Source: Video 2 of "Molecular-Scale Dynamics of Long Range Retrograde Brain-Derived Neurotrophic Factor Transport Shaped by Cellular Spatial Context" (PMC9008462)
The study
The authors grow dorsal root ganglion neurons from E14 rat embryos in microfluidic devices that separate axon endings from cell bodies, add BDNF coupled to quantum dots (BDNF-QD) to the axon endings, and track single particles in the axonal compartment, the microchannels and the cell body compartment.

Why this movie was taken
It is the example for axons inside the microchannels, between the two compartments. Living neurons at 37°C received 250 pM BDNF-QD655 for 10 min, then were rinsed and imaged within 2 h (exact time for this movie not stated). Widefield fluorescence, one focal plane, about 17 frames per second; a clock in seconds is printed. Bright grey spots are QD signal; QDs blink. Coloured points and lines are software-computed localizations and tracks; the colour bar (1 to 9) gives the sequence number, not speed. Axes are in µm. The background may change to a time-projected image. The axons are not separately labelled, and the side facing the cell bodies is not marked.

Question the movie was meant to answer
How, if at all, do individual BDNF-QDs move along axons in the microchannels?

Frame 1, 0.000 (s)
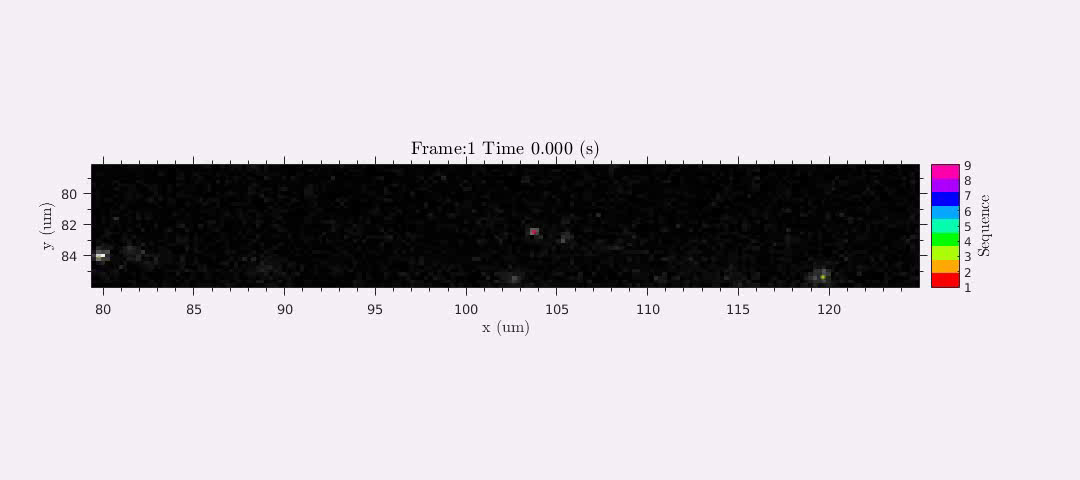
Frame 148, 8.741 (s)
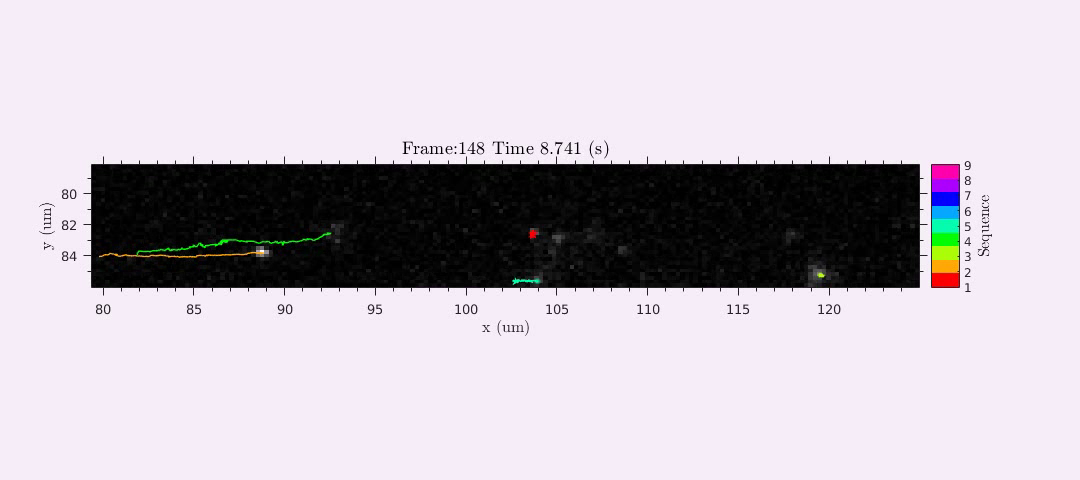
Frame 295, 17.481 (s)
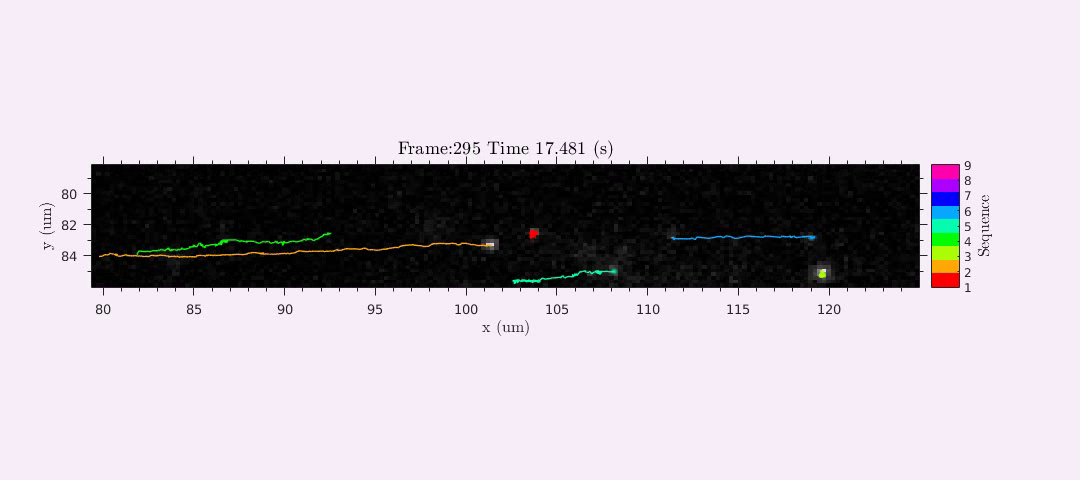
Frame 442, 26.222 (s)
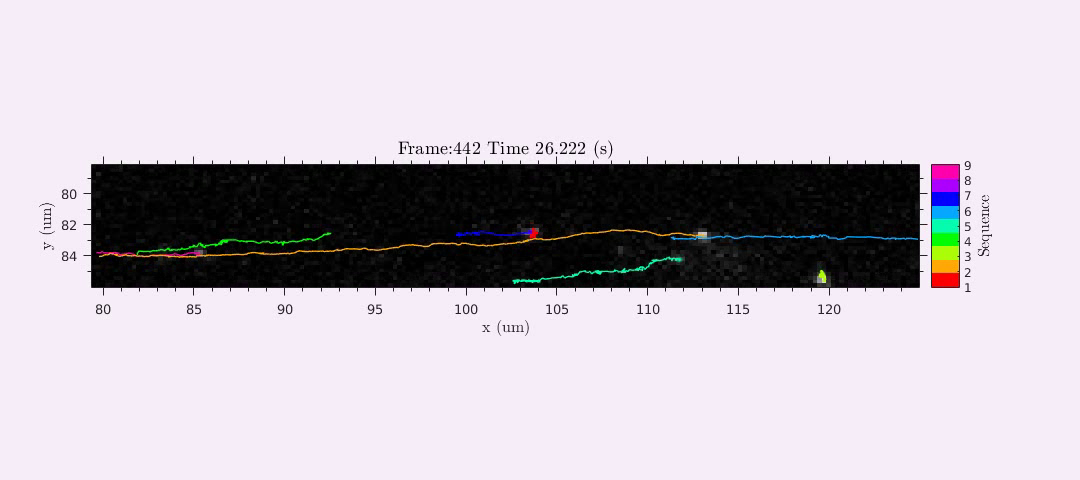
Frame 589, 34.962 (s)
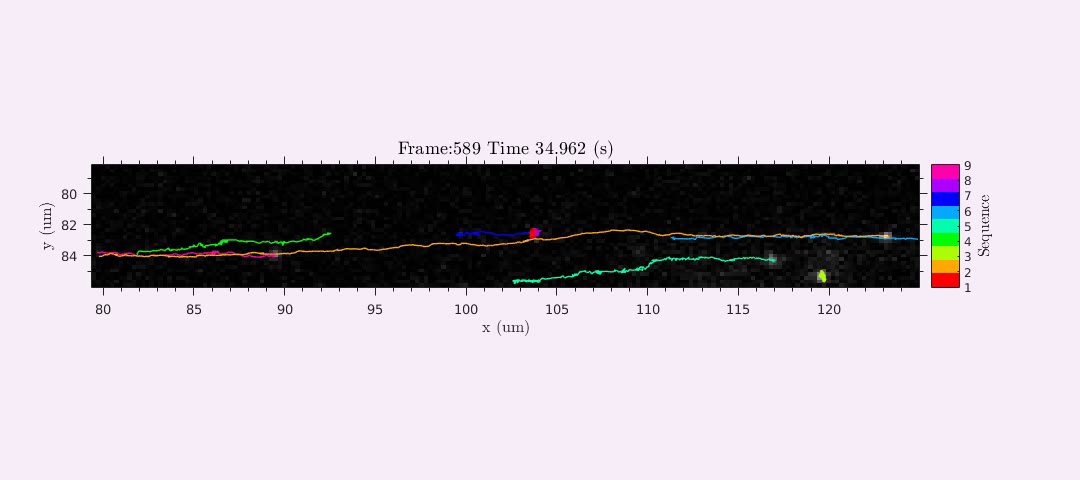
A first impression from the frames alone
Side-by-side cargoes on apparently separate paths are released from halts at nearly the same time and position, twice. Seen: the slow cargo creeps for about 10 s near 103-104 µm, then breaks into a run at about 10 s. The cargo halted near 105 µm on the main route restarts at about the same moment. At 24-25 s the slow cargo is stalled near 110 µm and the longest-tracked cargo nearly stops at the same distance along the channel. Both then resume within about a second. The paths lie about 1.5-2.5 µm apart, so the cargoes probably do not touch. The notes treat each event separately and mostly as coincidence, but the slow cargo takes part in both. Inference: a local event crossing neighbouring axons (a moving organelle or swelling, contact between axons, a local calcium change, mechanical squeezing) could gate motors on both sides. Chance is a serious alternative because the slow cargo stalls often.

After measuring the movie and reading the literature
Neighbouring cargoes restart together no more than chance
Twice in one movie a slow particle and a neighbour on another path start moving again within about 0.7 seconds of each other, but the slow one restarts so often that this count (2 pairs seen, 1.1-1.6 expected) is no more than chance would give.

Endosomes carrying BDNF travel along axons in runs broken by pauses. The first reader saw a slow cargo restart twice together with a cargo on the neighbouring route, and proposed that something local frees motors in adjacent axons.

The tests the claim needs did not support it. Pair counts do not exceed chance, it was not repeated in the one other movie with a usable pair, and labelled axons, calcium or organelles are not available, so no cause could be tested.

The two coincidences are mostly there. At 10 s an untracked main-route cargo halted at 105 µm leaves at 9.8-10.0 s. The slow cargo, about 1 µm behind and nearly 3 µm to the side, leaves at 10.3-10.4 s. At 24.7 s the orange cargo speeds up at 110.7 µm while the slow cargo leaves 110.5 µm, less than 0.3 s apart and about 1.65 µm to the side. Orange did not stop but crept. Immobile spots show no stage jump.

The slow cargo restarts so often that 48% of moments lie within 1 s of one of its restarts. Eight trajectories gave two neighbour pairs within 1 s and 1.5 µm; time-shifted tracks give 1.6 and shuffled ones 1.1, with P 0.23-0.60 over five rules. The detector can see coordination: for the two cargoes on one axon in Video 6, 7 of 10 restarts fall within 1 s against 2.5 expected. That control used time only, and power in the main movie is low.

Some measurements lean the other way. Of four overlapping halts within 3 µm of the slow cargo, three end within 1 s of its restart, including both within 1.5 µm. At the 48% base rate three or more of four has a chance of about 0.28. The out-of-focus cargo also leaves with the slow one near 16.7 s.

Others lean against. In the first event that same out-of-focus cargo, between the paths, stays halted for a further 6-7 s. Near the second, a cargo 10 µm away restarts within half a second. In Video 3 two cargoes halted at one place leave about 10 s apart, although identities may have swapped.

Another main-route cargo halts near both places at other times, so pause-prone spots may contribute; local stalling is described in PMC6823667. That is inference.

The source paper reports pauses and same-axon pairs. Figs 1, 4, 6 and Image_2 stayed unopened. I conclude: two real near-coincidences in one movie, best read as chance; a rare weak coupling is not excluded.

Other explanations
1. Pause-prone places near 105 and 110 µm that act on location, not time; about 30% as a contributor alongside chance. For: main-route cargo B halts at 105.4-106.4 µm (0-7 s) and 109.7-110.2 µm (12-16 s). Against: orange passes 105 µm at 20-21 s without stopping; 2 of 2 places rest on one further cargo; no structure labelled. Untested beyond this.

2. A local event freeing motors on both paths; about 5%. For: event 2 timing, and 3 of 4 overlapping halts ending within 1 s. Against: no excess over null; the halted cargo between the paths not released at 10 s; Video 3 neighbours part about 10 s apart. Track 7, 10 µm away, restarting at 24.2 s would make a common cause non-local.

3. Both paths in one axon or bundle, cargoes mechanically linked; about 5%. For: axons are not labelled and the Video 6 same-axon pair is coordinated. Against: separation of 1.65-2.9 µm and different pause histories before and after.

4. Stage jump, focus change or tracking artefact; about 2%. Against: static spots show no step; a gap in the drawn track 5 at 24.5-25.2 s was filled from frame-by-frame tips.

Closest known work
Nearest opened: PMC6823667 (Crowd Control review, passages only): stationary cargo and actin-rich regions stall moving cargo locally. Same: place-dependent stalling. Differs: nothing in the passages about shared timing between axons. Its list cites Che, Chowdary and Cui 2016, 'Cargos slow down when crossing stationary organelles' (title seen only).
PMC9008462 (source, opened): same stop-and-go movement and coordinated same-axon pairs; nothing on separate paths.
Not opened, search openings only: PMC7873188 (pauses at microtubule ends); PMC4735336 (NGF/proNGF tracking in compartmented DRG axons).
What would be left as new is synchronous release across neighbouring axons, which six searches did not find in print but which these data do not support.

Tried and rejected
Stage drift or jump: rejected with static spots. Strict pause rule: removes event 2 because orange only slows. Looser rules: no excess.

Measurements that favour the finding, kept on record: 3 of 4 overlapping halts end within 1 s; at 16-17 s the slow cargo (16.8 s), the out-of-focus cargo (about 16.7 s, by eye) and B (16.0 s) leave within a second, 1.7-3 µm apart. The out-of-focus cargo is not in the pair count, so that count may be low by one; 3 pairs would still have P about 0.19 against the time-shift null, though that null would rise as well.

Limits: 8 trajectories; every third frame for traced cargoes; times read from the drawn plot at about 0.1 s per pixel; pair count covers all neighbours, not only side-by-side paths; tracks 4 and 9 windowed by hand because of stray coloured pixels.

